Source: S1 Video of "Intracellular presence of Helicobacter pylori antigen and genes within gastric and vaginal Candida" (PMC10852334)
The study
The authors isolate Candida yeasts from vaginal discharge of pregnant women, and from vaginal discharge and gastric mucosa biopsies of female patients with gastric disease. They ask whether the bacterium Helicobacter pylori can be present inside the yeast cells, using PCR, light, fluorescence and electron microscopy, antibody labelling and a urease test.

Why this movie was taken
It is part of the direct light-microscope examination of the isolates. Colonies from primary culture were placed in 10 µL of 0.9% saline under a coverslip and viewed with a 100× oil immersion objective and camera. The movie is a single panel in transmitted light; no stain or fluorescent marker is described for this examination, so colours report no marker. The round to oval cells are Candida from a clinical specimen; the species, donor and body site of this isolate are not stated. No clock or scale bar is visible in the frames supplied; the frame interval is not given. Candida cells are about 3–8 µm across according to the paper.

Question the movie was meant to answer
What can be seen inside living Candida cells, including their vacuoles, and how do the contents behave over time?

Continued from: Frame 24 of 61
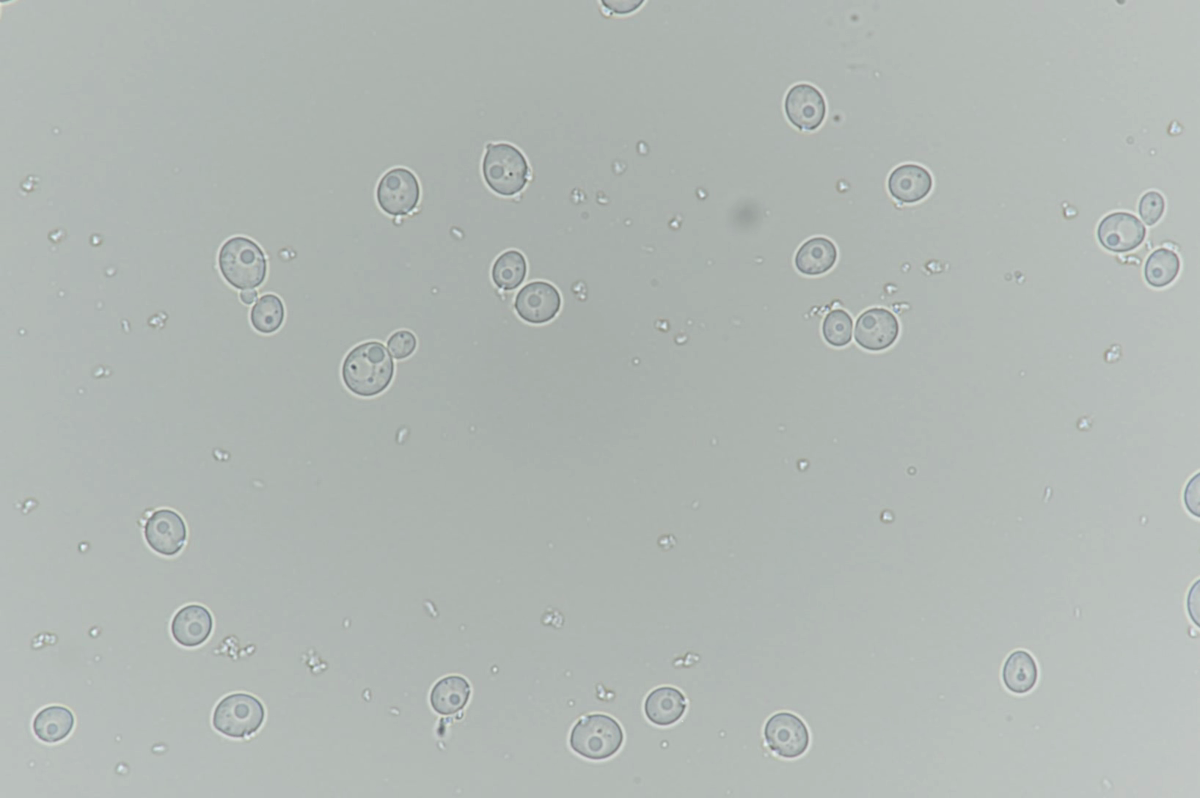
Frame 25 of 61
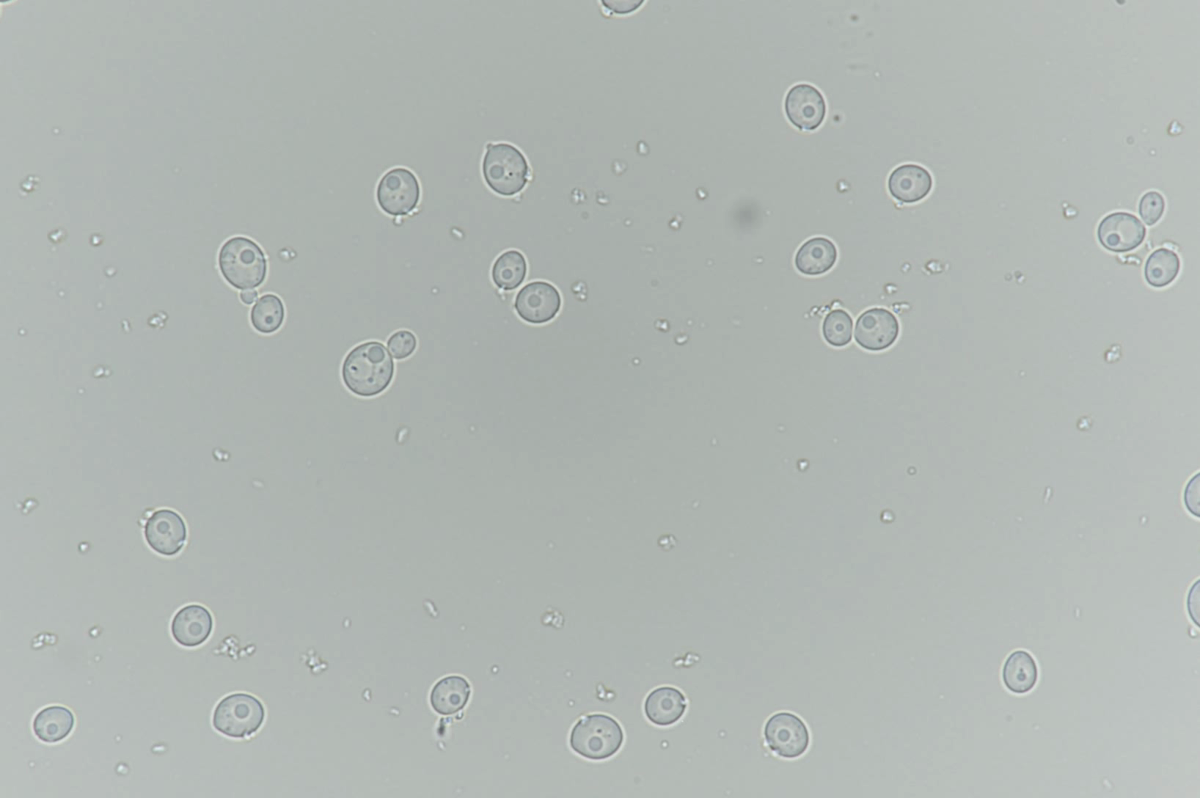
The mobile granule in the large budded mother turns slightly over this single step, while the yeasts themselves stay at rest and no granule clearly travels. The granule becomes slimmer, paler and more crosswise on its side of the paler area. The image is no softer and the fixed granules do not fade, so this is probably a small further turn or tilt of the body itself. Its failure to leave that spot still fits a loose contact or a tight pocket.

The egg-shaped cell keeps its granule against its round body, and the larger cell of the touching pair keeps its dark granules near the wall, so both sets are probably held by dense cytoplasm or membrane. Outside the cells, even thin, rod-like particles keep the same position and orientation. Free particles this small would normally jiggle in saline, so these are probably stuck to the glass; if any are bacteria, their stillness does not tell us whether they are alive.

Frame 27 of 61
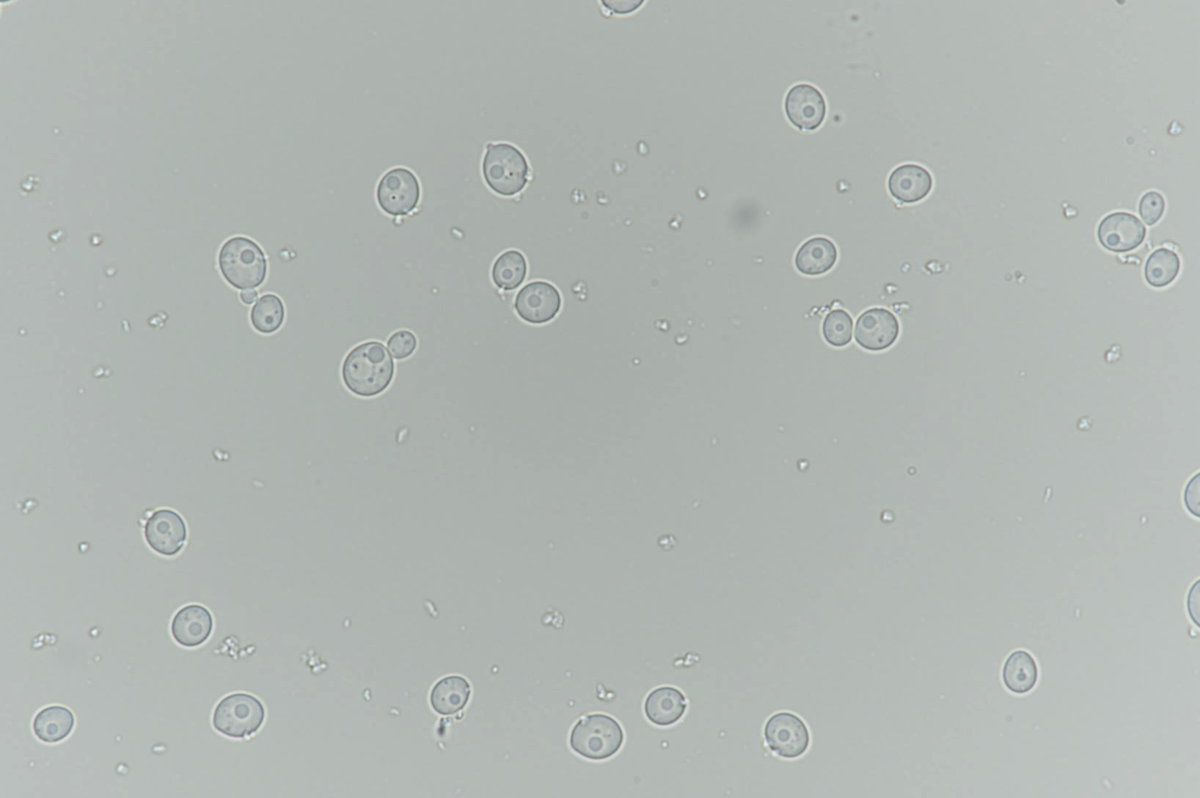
Small bodies in three different yeasts change independently over this interval, while the cells themselves stay at rest. In the large budded mother, the mobile granule goes from dark and drawn out to paler and shorter, without leaving its side of the paler area. That fits continued turning, or a small drop out of the focal plane, with a loose contact or tight pocket still holding it.

In the separate oval cell, one of the two small granules below the smooth round body becomes distinctly darker by the end, while its partner changes less. In another large oval cell, one with a particle stuck to its wall, a roundish granule drifts sideways by about half its width and fades. A focus change across the whole field should not darken one body, fade two others and leave their neighbours alone, so these bodies probably shift or turn in depth on their own. Local thermal jostling is therefore not limited to the large mother. None shows directed travel beyond this short drift, and none can be identified from it.

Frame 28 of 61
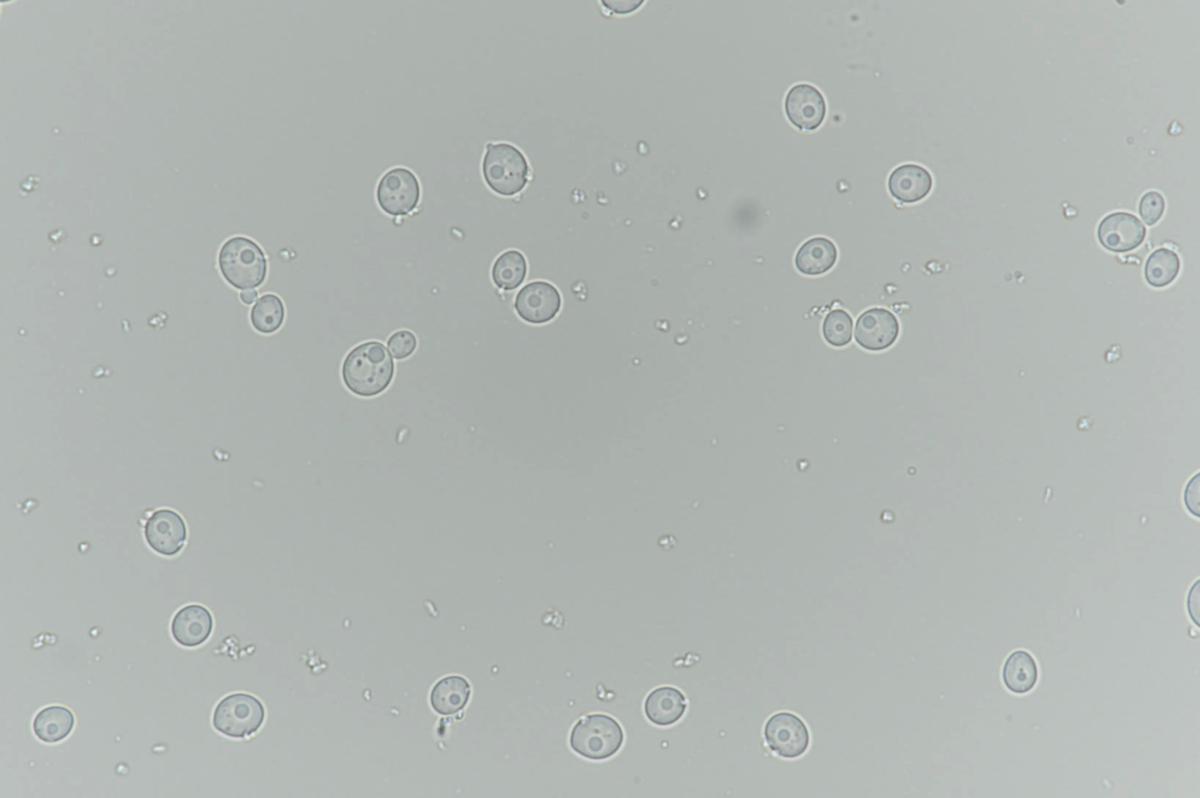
The mobile granule in the large budded mother has left its resting place. In one step it moves by a little more than its own width, away from the side wall and toward the bud end, and it now looks darker. The neighbouring granules and the smooth round body stay put, so this is neither drift of the whole cell nor general stirring. A body in watery sap could make such a step by thermal jostling, so the tight pocket I favoured earlier is less likely, though a loose or flexible tether still fits. The darker outline probably reflects turning or a rise into focus. One step cannot show swimming or transport, and does not identify the granule.

In the separate oval cell, the granule that had darkened is pale again at nearly the same spot beside its partner. That brief darkening probably came from bobbing through the focal plane, because the same granule had already changed place beside its fixed partner earlier. It too seems to be loose in fluid. No bud visibly grows or separates.

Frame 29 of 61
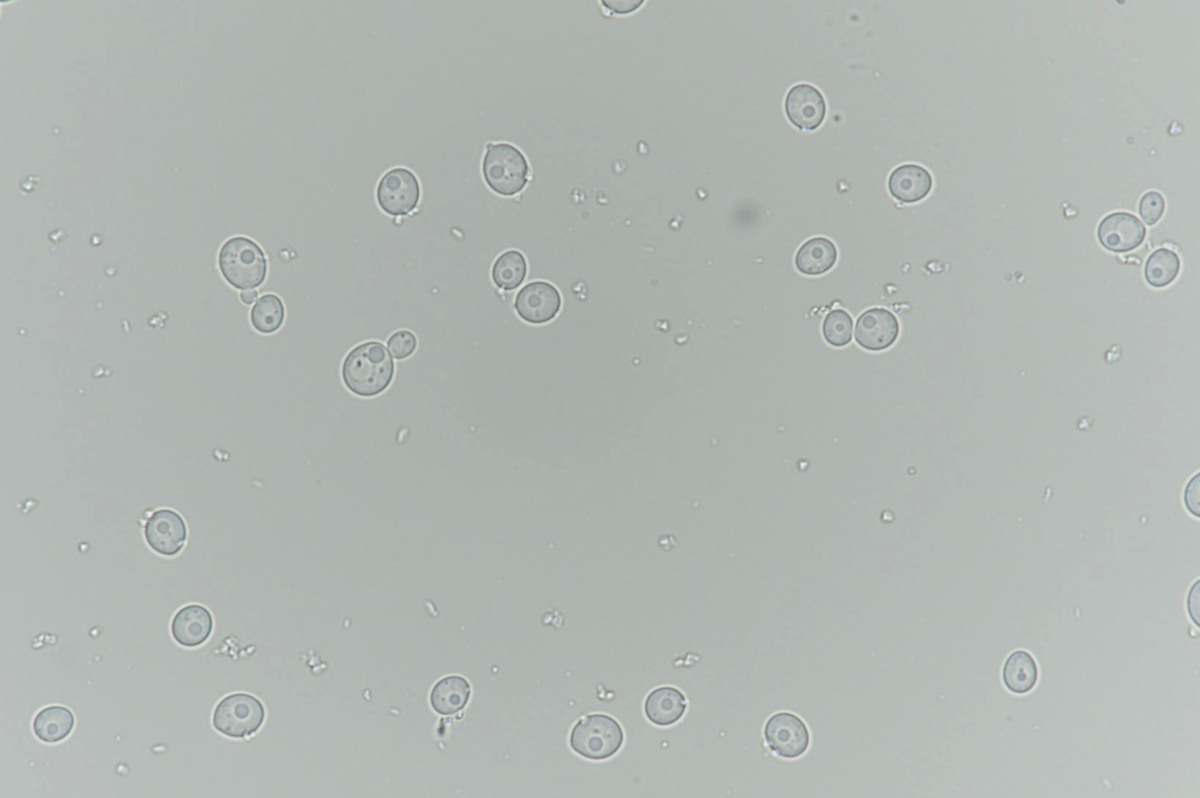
The mobile granule in the large budded mother stays close to where its last step left it. It neither carries on toward the bud end nor returns to the side wall, and the move since the previous frame is much less than its own width. One step followed by a near pause is what irregular thermal jostling in vacuolar sap, perhaps on a flexible tether, would produce. Steady transport or swimming toward the bud gains no support, although two positions cannot exclude it.

The granule looks darker and more compact, with a slightly slanted outline, so it has probably turned or risen a little in depth. Part of that may be sharper imaging, since the neighbouring granules and the one in the bud also look crisper. Those granules and the smooth round body hold their places, so they are probably still held in cytoplasm or against membrane. No bud grows or separates, and the granule's identity remains open.

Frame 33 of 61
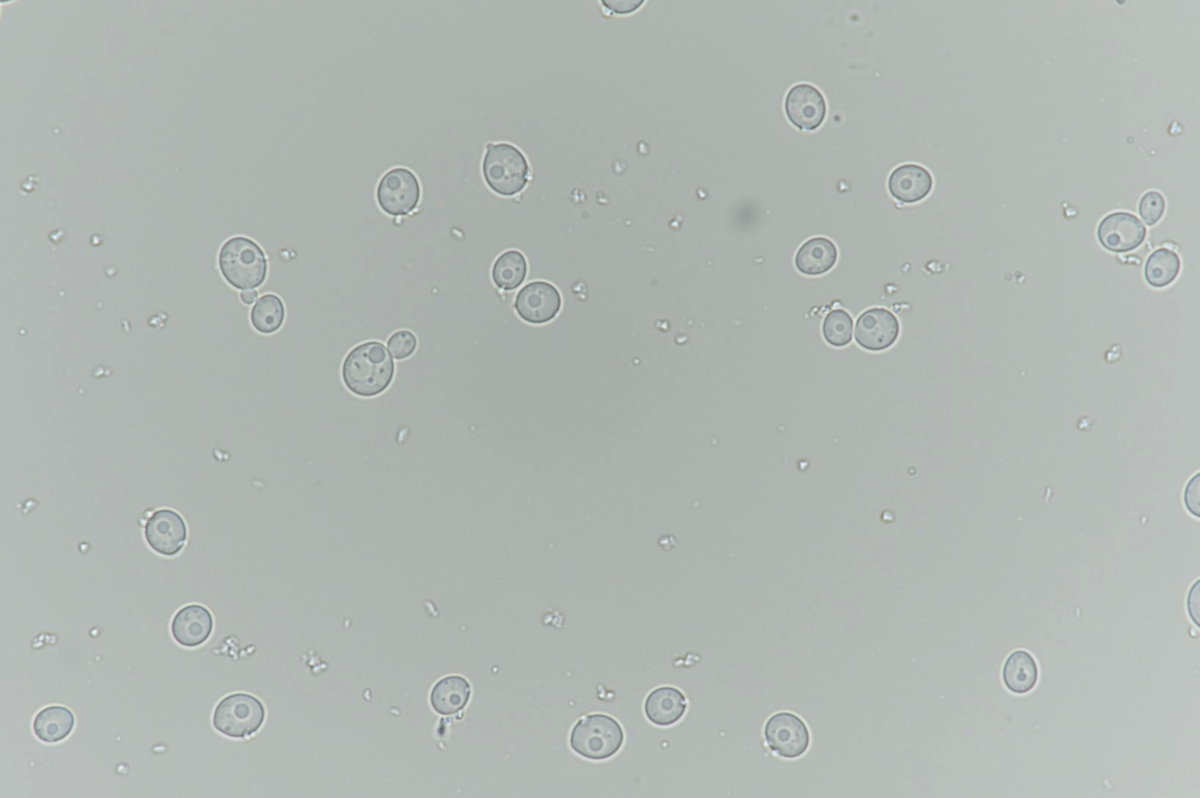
The mobile granule in the large budded mother is again turning more than it travels. It begins dark and compact, stays fairly compact through the middle of the interval, and ends thinner, paler and drawn out on a slant. Its centre shifts by no more than about its own width, if anything back toward the side wall, so the earlier step toward the bud has not become a journey. Thermal jostling of an elongated or two-lobed body in vacuolar sap would produce this, with a flexible tether or the nearby membrane limiting its range. Tilting out of focus could account for part of the thinning.

The slanted outline resembles the one it showed before and then lost, which suggests repeated reorientation rather than a change in the body's structure. Neighbouring granules and the smooth round body beside the bud hold their places, and no bud visibly grows. Neither swimming nor the granule's identity is established.

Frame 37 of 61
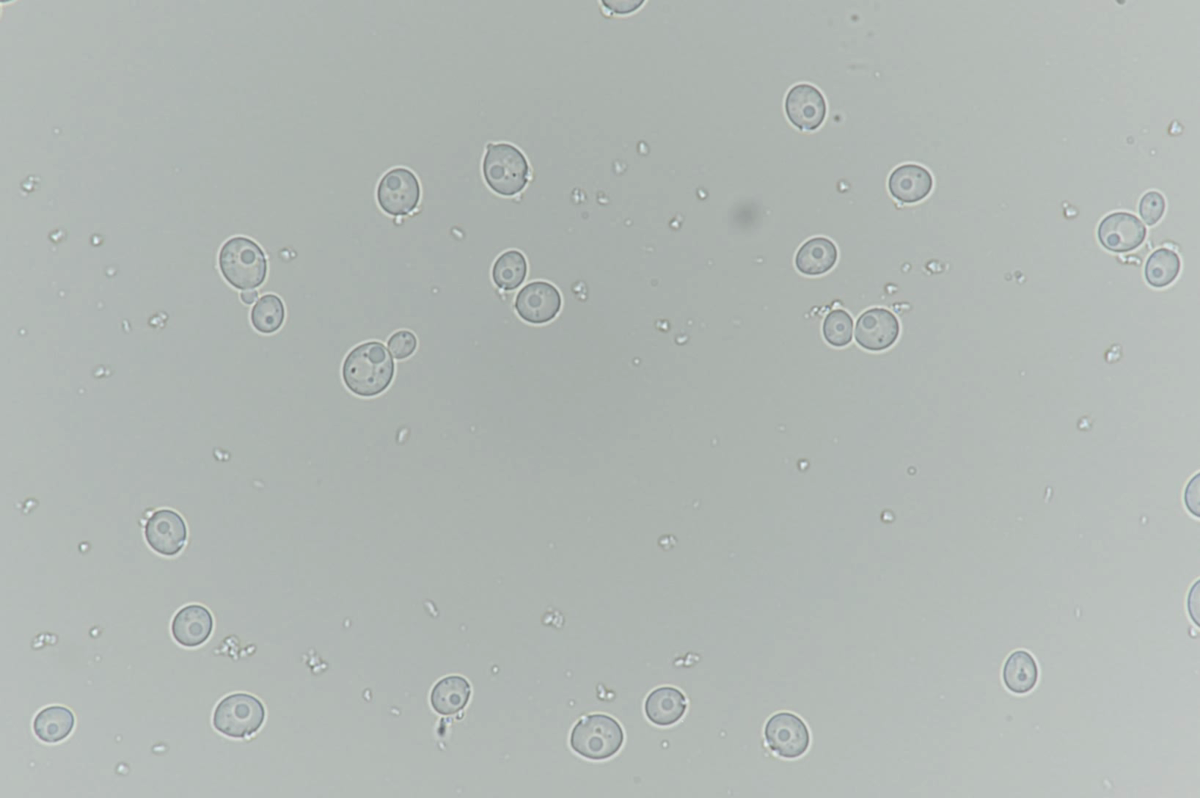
The mobile granule in the large budded mother has turned from its thin, slanted outline to a dark, compact one and moved back to the side wall, farther from the bud than it has been so far. It first darkens while lying crosswise, then shortens, and the compact form lasts through the final frames. Its net move is about its own length, so it has more than undone its earlier step toward the bud. Going out, back and beyond without a lasting direction is what thermal jostling in vacuolar sap would produce, with a flexible tether or the nearby membrane limiting the range. An elongated body seen more end-on would look this dark and compact, though a small change in depth could contribute.

The larger cell of the touching pair keeps its dark granules near the wall, and the egg-shaped cell keeps its granule against its round body, so these are probably still held in cytoplasm or on membrane. No bud visibly grows. Neither transport toward the bud nor swimming gains support, and the granule's identity remains open.

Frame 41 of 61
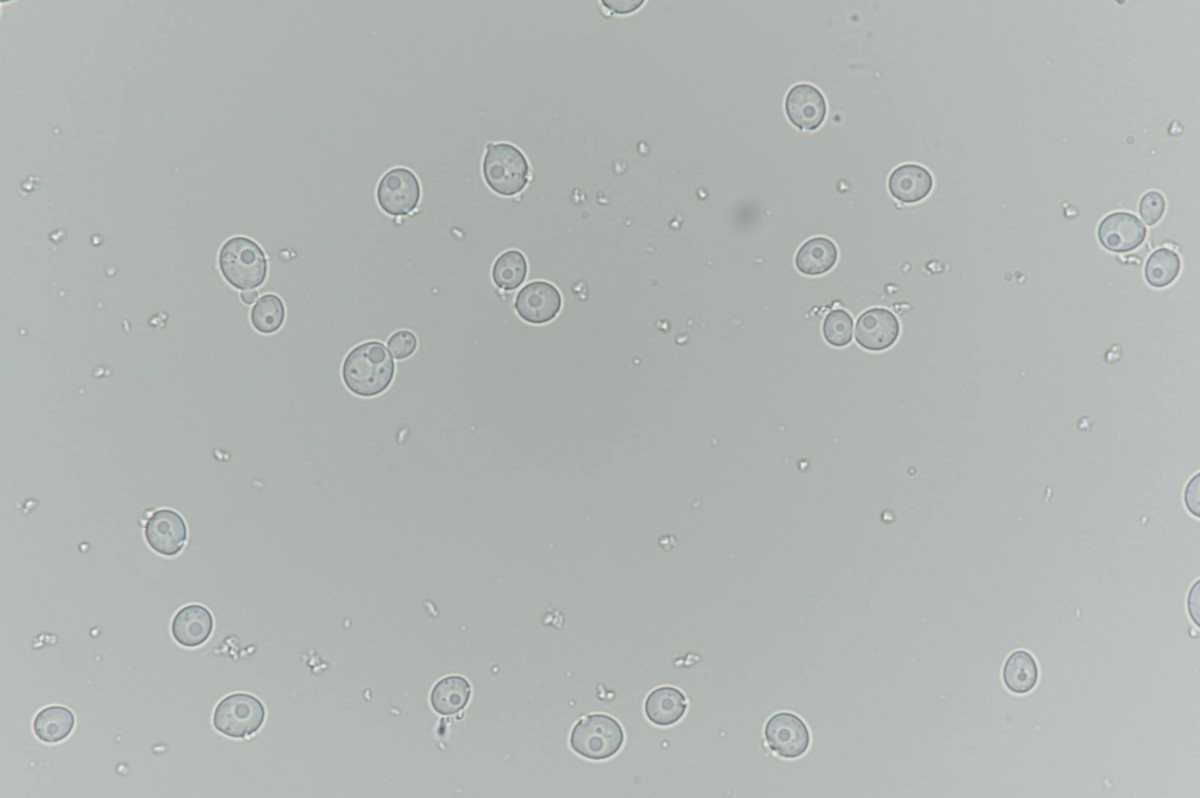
The mobile granule in the large budded mother slides a short way along the side wall and back, turning as it goes. From its dark, compact start it moves toward the bud end by about its own width, becomes drawn out and nearly crosswise, and returns to its starting level, paler but still elongated. The compact form it had settled into was therefore another passing orientation. Thermal jostling of a longish body held near the vacuolar membrane would keep turning and sliding it this way, though a small drop in depth could add to the final fading. Staying at the wall fits a flexible tether or a weak, reversible contact there.

In the separate oval cell, the looser of the two small granules drifts close to its fixed partner, so wandering continues in that yeast too. The egg-shaped cell's granule stays against its round body, and the larger cell of the touching pair keeps its dark granules near the wall, so dense cytoplasm or membrane probably still holds them. Rod-like particles outside keep their position and orientation, showing no swimming. No bud visibly grows, and the mobile granule's identity remains open.

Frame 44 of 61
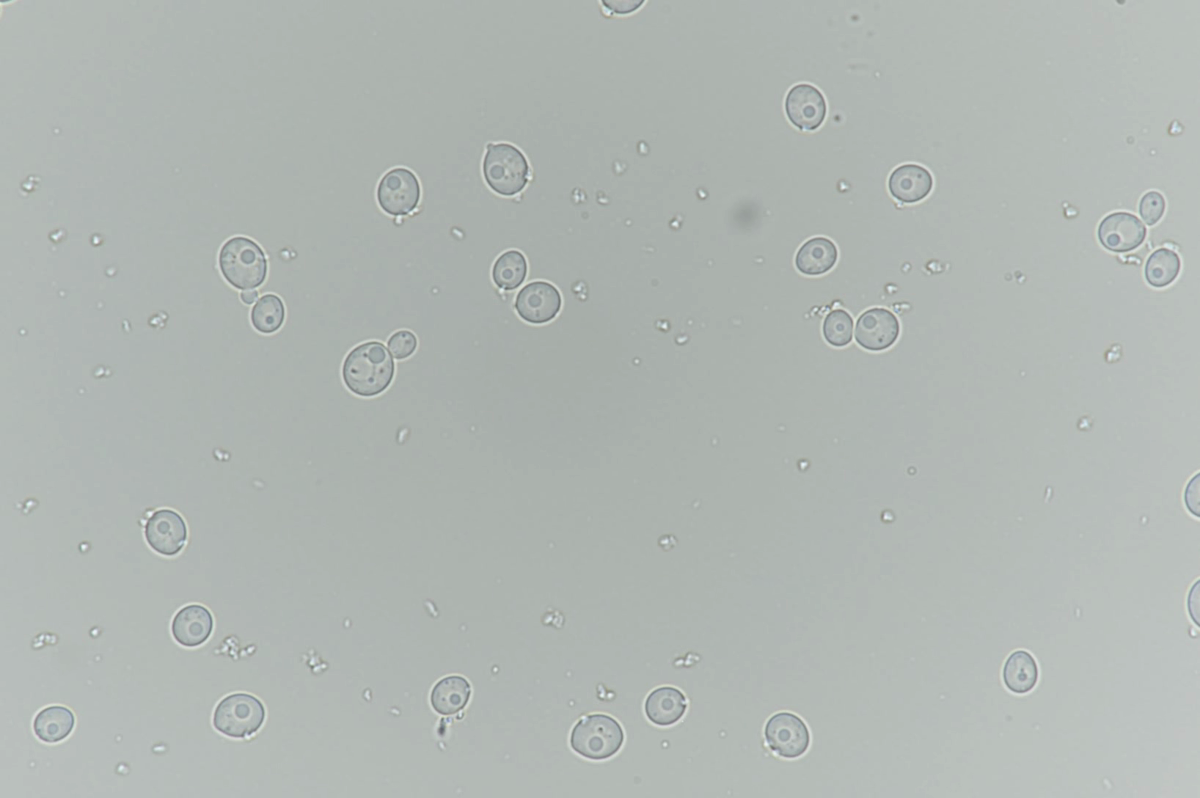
The mobile granule in the large budded mother now holds one orientation beside the side wall, showing its long side. It starts paler and ends darker, but it lies nearly crosswise throughout, with its long axis pointing toward the middle of the cell, and its centre barely moves. Darkening without a clear turn suggests that it rose into focus or levelled out, rather than rotated in the plane of view. The persistence of the drawn-out form over several frames strengthens the case for a truly elongated or two-lobed body. A short rod and paired polyphosphate granules both still fit.

Such a pause in the tumbling could come from a weak contact or flexible tether at the membrane, or simply from chance in thermal jostling. The neighbouring granules and the smooth round body keep their places, so the cytoplasm is not being stirred. No bud visibly grows, and nothing here shows swimming.

